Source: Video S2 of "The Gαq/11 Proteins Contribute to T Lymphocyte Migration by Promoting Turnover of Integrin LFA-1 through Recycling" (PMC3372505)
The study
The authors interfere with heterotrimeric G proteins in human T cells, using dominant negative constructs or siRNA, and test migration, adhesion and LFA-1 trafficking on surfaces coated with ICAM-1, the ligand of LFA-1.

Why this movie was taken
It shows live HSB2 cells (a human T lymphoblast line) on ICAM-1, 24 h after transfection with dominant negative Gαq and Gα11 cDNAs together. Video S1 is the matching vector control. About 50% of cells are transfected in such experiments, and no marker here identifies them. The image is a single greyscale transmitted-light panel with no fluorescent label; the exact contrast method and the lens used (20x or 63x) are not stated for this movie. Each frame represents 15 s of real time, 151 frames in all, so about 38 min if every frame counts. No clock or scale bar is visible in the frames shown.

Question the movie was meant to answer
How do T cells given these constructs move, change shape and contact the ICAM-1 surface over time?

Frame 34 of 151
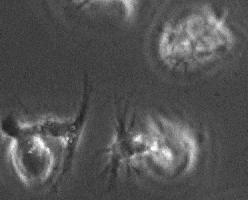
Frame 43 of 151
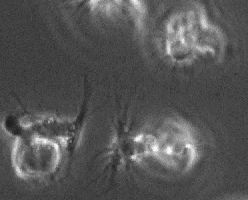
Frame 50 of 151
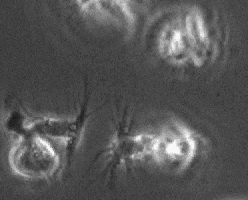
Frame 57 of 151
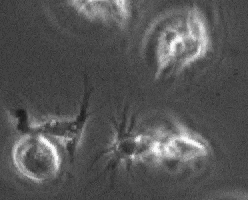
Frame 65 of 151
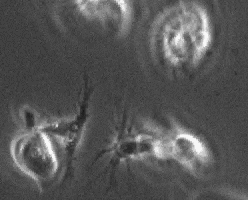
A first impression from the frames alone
Three cells turn a taut point into a dark, smooth lobe by a similar route in under a minute. Seen: in each cell a pointed or hooked extension is followed, within about 45 s, by a uniformly dark, granule-poor lobe at or near the same place. The angular corner becomes the knob, the hook becomes the pad or stalk, and the flank point becomes the bright-rimmed lobe. The two earlier lobes are later drawn in or resorbed. The summary lists the lobes but not this shared precursor. Inference: a tip may lose its cortical link or its grip under tension, and pressure then inflates an organelle-free bleb. Alternatively, a thin lamella may fold over or trap fluid. Known: blebs form where cortex and membrane separate. If this holds, collapse of a front into a bleb could be a way these tethered cells lose their fronts.

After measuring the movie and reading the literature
Dark lobes are real but share no route
Three tethered T cells each form a smooth dark lobe near a pointed edge, but only one of the three lobes clearly grows from the point itself, most pointed edges make none, and nothing here shows that a cell front has collapsed into a bleb.

The claim needs three tests: that lobes arise at the point, that points lead to lobes more often than not, and that lobes are membrane parted from its actin cortex. The first holds clearly in 1 of 3 lobes, the second fails in a small sample, and the third cannot be run on an unlabelled movie.

All three lobes are real, with interiors as smooth as the background. In the angular cell the corner held a dark sheet at frame 1, faded, and was dark again as a tracked patch from frame 19. The sheet then rounded up as one bright edge moved in. That rounding was fast, from 6 compact pixels at frame 29 to 155 at frame 34, as the first reader said; but the dark material came first and the image border hides the corner's tip. In the polarised cell the account fits: a tip curls, and a dark wedge appears on its inner side at frame 78 and fills out by frame 82. In the compact cell the pocket opens about 13 pixels behind the spike tip and is still growing at the end.

Of 14 hand-picked tip samples, 2 were followed by a clear compact lobe, one of them already dark. Earlier points on the same polarised cell gave none.

The control movie cuts both ways. It has very dark knobs at uropods, and one pointed extension at frames 90-92 is followed by a dark lobe at frames 94-97. Fig. 3B shows a dark uropod ball in control. But the control knobs measured less smooth than the lobes here, and an automatic count found compact dark patches in fewer control frames (63% against 95%). Size and focus differ between movies, and a control tip test was spoiled by bodies moving into the window. So dark knobs are not special to the treated cells, but whether the smooth front lobes are cannot be decided.

Blebs are a weaker fit. One study of T-cell blebs gives 19 s out and 32 s back; two lobes here lasted about 5 and 10 minutes. Fast steps could be missed at 15 s per frame, and the flank lobe may still be a bleb. I infer instead, at about 60%, that sheets and tips gather, curl or fold near the focal plane. Smooth dark patches in the tether of the same movie agree with this, but height and folding are untested.

The paper reports attached uropods and advancing fronts, not lobes. Bleb-based movement of T cells is known after microtubule loss. What is left as new is one hook, in one cell.

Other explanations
(a) Pressure bleb: for - smooth, rounded, compact knob formed in about a minute; T cells can bleb. Against - one T-cell study gives 19 s out and 32 s back (Arp3 knockdown, collagen), while two lobes here last about 5 and 10 min; these are dark in phase. It remains open for the flank lobe, which is still growing at the last frame. About 20%. (b) Focus or halo change as the main cause: bodies are bright and fringed, lobes dark; but outlines, neck and stalk move. About 10%. (c) Fold trapping fluid: fits hook and flank, untested. About 7%. (d) Effect specific to DN Gαq/11: not established; no transfection marker, three lobes in three cells, control sequence not matched. About 3%.

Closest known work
Nearest: PMC2808253 (opened): T cells treated with nocodazole, including on ICAM-1, lose stable lamellipodium and uropod and often move by RhoA/ROCK-dependent blebbing. Same: T cells, front replaced by rounded protrusions. Differs: drug cause, repeated blebs during movement. PMC7028084 (opened): leading-edge blebs in Arp3-knockdown T cells, none in controls; faster. PMC2994845 (opened): calpain-inhibited T cells on ICAM-1 with stuck rear; no lobes in the passages read. PMC3989058 (opened): bleb review. PMC5532237 (abstract only): Dictyostelium blebs at concave regions. Left as new: only a single hook whose inner side becomes a slow, lasting dark lobe, of unknown nature.

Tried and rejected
Automatic count of compact dark lobes: 95% of DN frames against 63% of control frames. This goes the way of the finding, but it also counts tethers, debris and body patches, and the movies differ in cell size and focus, so no comparison is drawn. Control tip test (10 hand-picked tips): compact dark area of more than 10 px within 8 frames at 6 of 10 (c23, c36R, c90, c97low, c100L, c124UL), but moving bodies and neighbours enter the window (seen for c100L), so it neither supports nor refutes a control rate. Control smoothness did not match, so my earlier wording that controls have equally smooth lobes is withdrawn. Fixed-box tracking of the control knob in f98-103 slid to the box edge and is not used.

